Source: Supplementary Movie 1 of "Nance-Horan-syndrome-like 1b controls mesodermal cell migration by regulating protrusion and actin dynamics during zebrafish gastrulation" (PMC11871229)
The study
The authors ask what Nhsl1b, a Nance-Horan syndrome family protein related to a known interactor of the Scar/WAVE actin-regulating complex, does in mesodermal cells of the living zebrafish embryo during gastrulation. They lower or raise its level and film the cells.

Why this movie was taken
It compares the lateral mesoderm at tissue scale after knockdown or overexpression, each beside its own control. Embryos are Tg(tbx16:EGFP), in which mesodermal cells are green. Four panels: top left, control morpholino; top right, morpholino blocking nhsl1b translation (MO Nhsl1b); bottom left, lacZ mRNA ("Control"); bottom right, nhsl1b mRNA ("Nhsl1b"). Views are lateral, starting at early gastrulation (about 60% epiboly). Mesoderm enters at the blastoderm margin and normally migrates toward the animal pole; the animal pole is probably at the top, but this is not labelled. Live imaging was by two-photon microscopy, one image every 2 min, clock 0 to 58 min; some file frames are repeats. Scale bars 50 µm.

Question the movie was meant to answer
Does changing the level of nhsl1b, down or up, alter the movement of the lateral mesoderm over about one hour, and if so how?

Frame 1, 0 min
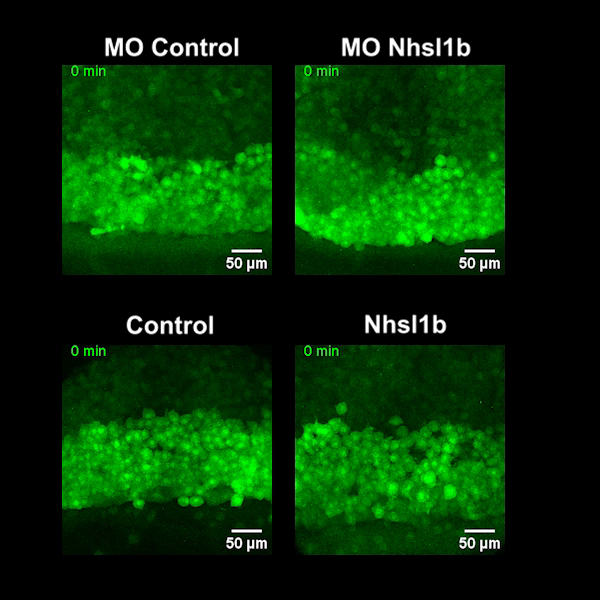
The lateral mesoderm has begun internalising at the blastoderm margin, and in all four embryos it forms a continuous belt between the dim yolk and the faintly labelled tissue toward the presumed animal pole. tbx16 promoter activity fills these cells with EGFP, so signal reports mesodermal identity, not actin or Nhsl1b. Normally, cells roll under at the margin and crawl away from it, between yolk and overlying ectoderm, while epiboly carries the margin the opposite way. Crawling depends on Rac, which activates Scar/WAVE and, through Arp2/3, builds branched actin that pushes protrusions forward. Nhsl1b probably tunes this step; depleting or adding it tests whether its dose sets how well the sheet advances.

The belts are already several cells deep, roughly 110–160 µm from margin to front, with ragged fronts of rounded, loosely packed cells, as expected of mesenchymal cells rather than a sealed epithelium. In the nhsl1b-overexpressing embryo, a couple of cells sit ahead of the main front and thin projections are visible there, but fine spikes also edge the lacZ control. The knockdown belt follows a curved margin. Because belts start with different shapes and widths, and one still shows no movement, each must be judged by its own subsequent advance.

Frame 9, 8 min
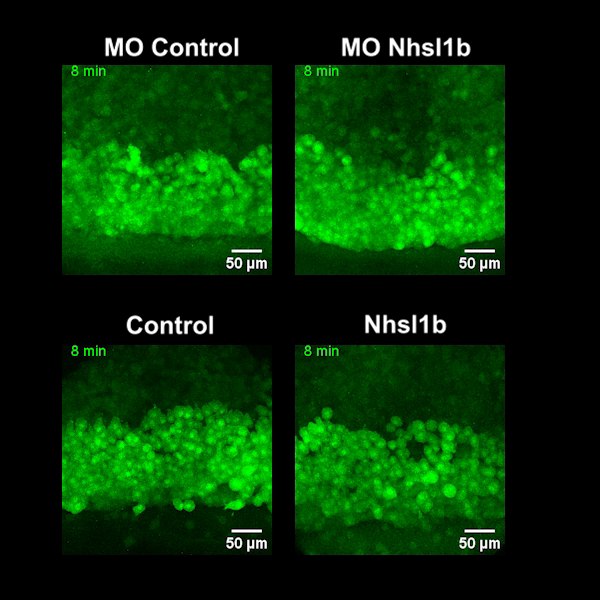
The mesoderm has started to spread, but unevenly. In both controls, parts of the front advance about 10–20 µm toward the presumed animal pole. The brightest cluster in the control-morpholino embryo moves forward and reshapes, and the central lacZ front bulges past its flank. That pace, 1–2 µm/min, fits active crawling of loosely attached cells, probably pulling on neighbours or matrix.

The knockdown belt gains brighter cells at one flank of its front, while the trough in its centre barely moves. The margin shifts a few µm toward the yolk in every embryo, including both controls, and the faintly labelled cells overlying the mesoderm drift the same way at roughly 0.5–1 µm/min. Epiboly therefore probably continues in all four, the mesoderm crawls against it, and belt widening alone cannot be read as migration. In the overexpressing embryo, cells protrude and rearrange with less uniform advance: gaps between cells persist and one becomes clearly ringed, while the isolated leading cell drifts about 25 µm sideways and slightly back toward the sheet. Extra Nhsl1b may weaken directional persistence or cohesion, but gaps were already present, and eight minutes cannot establish a dose effect.

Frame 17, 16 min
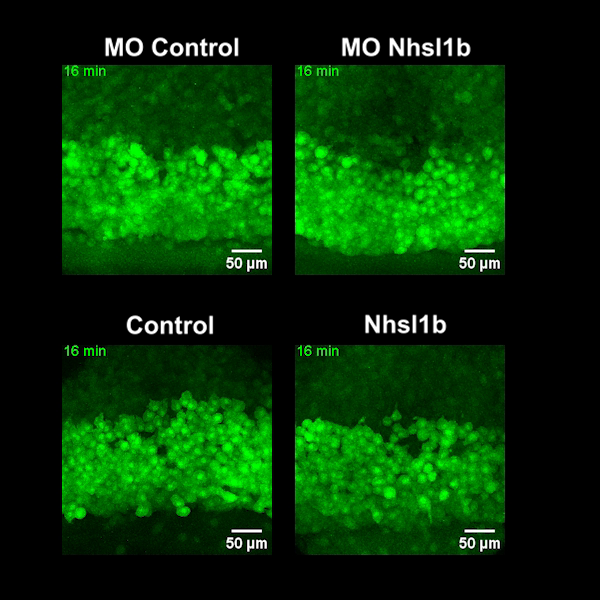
The control mesoderm keeps crawling toward the presumed animal pole, while both altered embryos begin to lag. In the lacZ control, the central bulge gains roughly another 15 µm and its leading cells become pointed. The control-morpholino front gains about 5–15 µm and levels out: cells close one notch while a cleft opens elsewhere, so neighbours exchange places as the population moves forward.

The knockdown front gains less, with its left flank almost stationary and its central trough filling only slightly, while its margin moves about 7 µm toward the yolk. The control margins move about as far, so epiboly is not visibly slower here; what differs is that most of this belt's widening comes from the margin rather than the front.

In the overexpressing embryo, the isolated leader has rejoined the sheet, leaving that flank about level. Other front cells extend tapered projections, and the ringed gap becomes irregular and elongated without closing. Deeper in the belt, two large rounded bright cells each split into a pair of smaller cells, one by 10 min and the other by 16 min, so proliferation continues despite the weak advance. These cells are motile but make little net progress. Perhaps protrusions form without being converted into sustained traction; excess Nhsl1b could disturb their timing or stability, but EGFP cannot show actin turnover.

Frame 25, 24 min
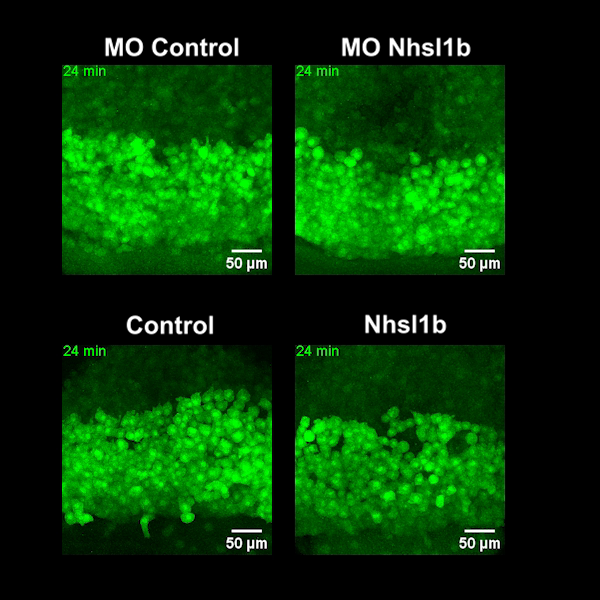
The control mesoderm continues to advance, and the overexpressing front now moves too, so only the knockdown belt clearly lags in this interval. In the lacZ embryo, the raised front broadens as its flank gains roughly 20 µm, its former crest gains less, and an internal gap closes, so followers probably fill space behind the leaders. The control-morpholino front gains about 5–15 µm, with a fine projection at its edge.

In the knockdown embryo, a few leaders move forward on one flank, but the opposite flank is level or slips back several µm and the trough persists. Its margin moves about 7 µm toward the yolk, but the control margins move at least as fast while their fronts still advance. Marginward tissue flow alone therefore does not explain the lag; weak or poorly directed crawling is the likelier cause.

Overexpressing cells keep extending spiky protrusions. Much of their front gains about 5–10 µm, close to the controls, with a further step in the centre where a loose cluster moves ahead. The central space stays open, bordered at the front only by a thin chain of cells, and a second space on the flank roughly doubles in area. The front thus advances as a strand while cells behind it separate, which fits altered cohesion or uneven traction; EGFP cannot separate these.

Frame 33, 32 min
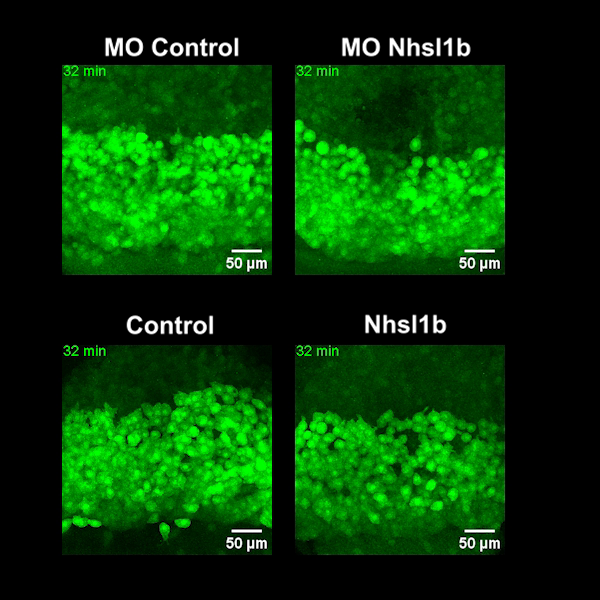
The knockdown mesoderm is now advancing mainly through a few individual cells. One front cell gains about 25 µm with a tapered leading projection, more than half of it in the last two minutes, and pulls clear of the sheet. Both flanks gain roughly 5–10 µm, but the central trough stays open and looks sharper. Cells low in Nhsl1b can therefore still polarise and crawl, so the deficit is probably in how consistently they do so, perhaps with weaker coordination between neighbours; the morpholino dose may also vary from cell to cell.

The control belts keep advancing at about their earlier pace, by 5–10 µm over most of each front. The control-morpholino front is now nearly straight apart from its persistent cleft.

The overexpressing front, which had moved in the previous interval, stalls and gains only a few µm. Cells enter and break up the gap at one flank while the central gap persists. Several bright deeper cells drift a few µm toward the margin, probably carried by epiboly, so rearrangement adds little forward movement. Overexpression therefore gives the slower front over this interval, but the two phenotypes fluctuate and a single interval cannot rank them.

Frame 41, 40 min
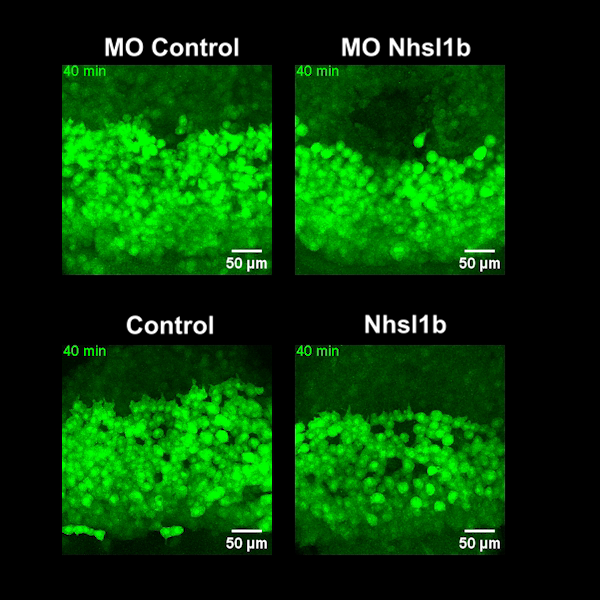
The control mesoderm keeps advancing at a steady pace. The lacZ front gains about 5–15 µm and carries more pointed projections, while the control-morpholino front gains around 10 µm in places. A few control-morpholino cells outpace it, one climbing roughly 25–30 µm from beside the cleft, so individual scouts are not unique to knockdown.

The knockdown embryo's isolated leader loses its taper, rounds up, then re-extends a process toward the animal pole, with little net gain. This run-and-pause behaviour suggests poor persistence, but normal zebrafish mesendoderm progenitors also alternate runs with slow, poorly directed tumbles (PMC5010735). One flank slips back 5–10 µm, while a single cell moves ahead on the other and the trough partly fills.

In the overexpressing embryo, cells level the front without moving it much, and spaces enlarge behind a thin, still-spiky leading row. Weaker traction or cohesion could explain this, but smaller gaps also open in both control sheets, so gaps alone are not diagnostic. The control margins shift about 13–16 µm yolkward, faster than before and faster than either altered margin, so the control sheets spread in both directions at once.

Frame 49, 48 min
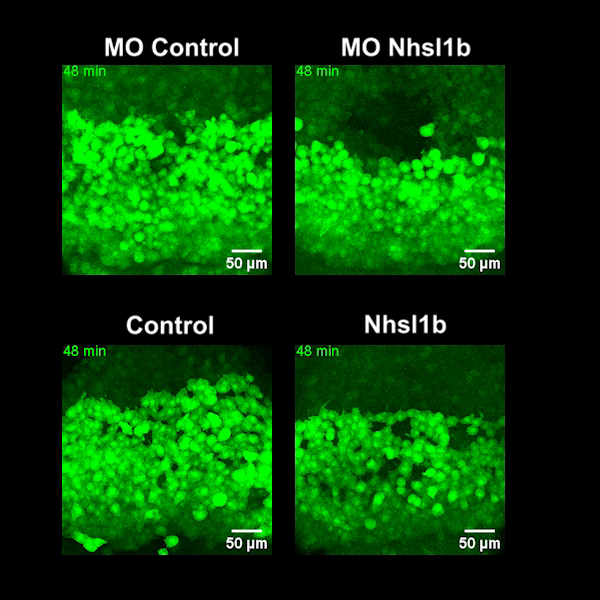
Both control sheets keep advancing. The control-morpholino front gains about 10–20 µm over much of its length, and a leading cell throws out a tapered protrusion that later shortens as neighbours catch up. Cells on both sides narrow the cleft, consistent with neighbour exchange during collective movement, although a space some 40–50 µm across opens behind it. The lacZ front gains roughly 5–15 µm.

The knockdown embryo's isolated leader crawls another 15 µm or so, rounds up by 46 min, and then shows only a blunt lobe, so it is possibly pausing or preparing to divide. A bright neighbour slips back slightly, most of both flanks barely advances, and rounded cells still line the broad trough. Motility therefore persists without steady advance of the whole front.

In the overexpressing embryo, the front stays nearly level despite fine projections. A gap on one flank widens to about 50 µm, leaving a thin cellular bridge at the front. Followers may fail to keep contact with or fill in behind the leaders, suggesting altered cohesion or traction rather than loss of protrusion. The control-morpholino sheet opens a space of its own while moving well, however, so a gap does not by itself mark a migration defect.

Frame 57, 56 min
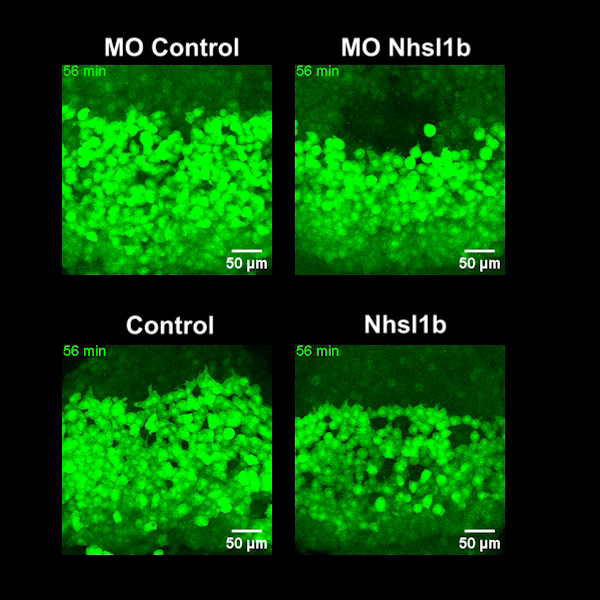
Both altered mesoderm populations now make real headway and, in this interval, gain at least as much as the controls, so changing Nhsl1b in either direction seems to make spreading slower or less regular rather than block it. In the overexpressing embryo, most of the front gains about 10 µm toward the presumed animal pole, with almost none beside the flank gap. That gap narrows to about 40 µm. Centrally, two neighbouring spaces are now similar in size, separated by a thin cell link under the leading row. Spaces thus partly close and reopen instead of growing steadily, so filling is probably delayed or unstable.

Knockdown cells advance roughly 5–15 µm on both flanks and in the trough, several with short pointed processes. Their isolated leader stays round and nearly stationary, without visibly dividing, so collective progress does not depend on it.

The lacZ front gains only about 0–5 µm over most of its length, behind longer protrusions, while its margin keeps moving yolkward. The control-morpholino front varies from level to about 13 µm; a cell beside its cleft repeatedly stretches and rounds with almost no net gain, showing that normal cells also pause. Controls lead through their earlier, steadier gains, but single embryos cannot establish the size or mechanism of the effect.

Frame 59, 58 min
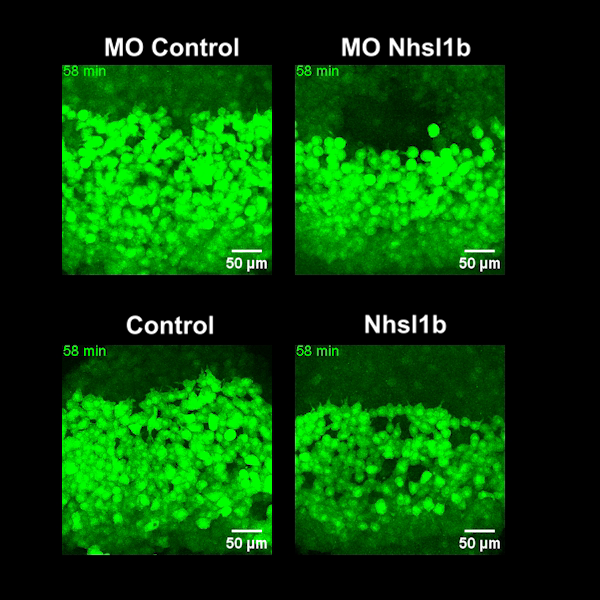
Mesodermal cells mostly turn over their protrusions in these last two minutes, and the main fronts shift by no more than a few µm. Tapered projections along one flank of the lacZ front shorten while others persist. Overexpressing cells still bear fine spikes, some more distinct than before, and their gaps remain. The knockdown cell that had a pointed process rounds up, keeping a fine sideways extension, and the isolated leader shifts about 5 µm sideways without rejoining the sheet. Control-morpholino cells rearrange around a cleft that stays open.

Over the hour, mesodermal EGFP also brightened, by about half in the controls and under a third in both altered embryos, probably as reporter accumulated, although depth and display scaling could contribute. These embryos suggest that too little or too much Nhsl1b reduces mesoderm advance without abolishing motility. An effect in both directions would fit a regulator needed at a balanced level, perhaps because protrusions must be both produced and stabilised to give traction. In mouse melanoma cells, losing the relative NHSL1 speeds migration (PMC8478917), so the zebrafish protein need not act as a simple brake. That is inference: EGFP shows cell movement, not actin, and testing it needs tracked cells in replicate embryos and labelled actin.

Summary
Lateral mesoderm cells spread by crawling away from the blastoderm margin, presumably toward the animal pole, while the margin and the faintly labelled overlying cells move toward the yolk. They behave as loosely attached mesenchyme, extending and retracting processes, exchanging neighbours and sometimes dividing as the population advances. In other systems, Scar/WAVE and Arp2/3 build the branched actin that drives such crawling.

Belts were already several cells deep at 0 min. By 58 min the control fronts had gained roughly 50–75 µm (control morpholino) and 35–70 µm (lacZ), at a fairly steady pace. Knockdown flanks mostly gained 10–20 µm, with a loose group further ahead at one far edge. The trough gained about 40 µm, mostly late, and one cell ran ahead from 32 min, later pausing and rounding. The overexpressing front gained about 15–45 µm in steps, chiefly at 16–24 and 48–56 min, while gaps opened and partly closed behind it. Margins moved yolkward in all four, furthest in the controls (about 60–70 µm against 30–40 µm), so belt width overstates migration everywhere. EGFP brightened by about half in controls and under a third in altered embryos, perhaps partly through depth or display scaling.

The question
In these embryos, lowering or raising Nhsl1b reduces animalward spreading without stopping it. The movie answers partly. The lag is clearest at 48 and 58 min against 0 min: both control fronts rise well above their starting levels, the knockdown flanks rise little, and the overexpressing front stays lower and gapped. Front-to-margin distance, which whole-embryo drift cannot change, grew by roughly 110–130 µm in controls and 60–70 µm in altered embryos; part of that difference is slower margin movement. The gap between conditions is not constant: the overexpressing front matched controls at 16–24 min, and both altered fronts matched or beat them at 48–56 min. The phenotypes differ: knockdown leaves a compact belt of rounded cells with a trough, overexpression a spiky front over gaps. The study's tracking movie agrees for knockdown: control nuclei make long animalward tracks, while knockdown tracks are short and meandering and their front advances about a quarter as far. It does not cover overexpression. With one embryo per condition here and different starting shapes, effect size and mechanism remain open.

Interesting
1. Overexpressing cells form a thin, fairly level leading row over several large gaps (48 and 58 min). Leaders may outrun or detach from followers, or protrusion may lack traction. The gaps are clear and appear early, but both controls also open spaces as they spread, reaching 40–50 µm in the control-morpholino embryo, while the knockdown belt opens few. Specificity is low to moderate. Test with membrane and cadherin reporters and gap counts across doses.

2. Knockdown front cells look rounder and less spiky than overexpressing ones at 58 min, suggesting that Nhsl1b dose affects protrusion number or lifetime. Confidence is low to moderate, because several knockdown cells do bear short processes at 56 min, and brightness and depth affect what is visible. Losing mammalian NHSL1 stabilises lamellipodia and speeds cells (PMC8478917), so the slowed knockdown front was not predictable from it. Test with mosaic labelled actin, and transplant knockdown cells into control hosts to see whether the defect is cell-autonomous.

3. The knockdown leader runs, rounds up and pauses ahead of its sheet (32–58 min). It may have escaped normal cohesion, received less morpholino, or be a normal scout, since control-morpholino scouts appear at 40 min. Normal mesendoderm progenitors alternate runs and tumbles, and shifting that ratio either way makes migration less precise (PMC5010735), one possible reason both doses slow spreading. The behaviour is clear, its link to Nhsl1b weak. Test by tracking run and tumble times with a co-injected tracer for morpholino dose.

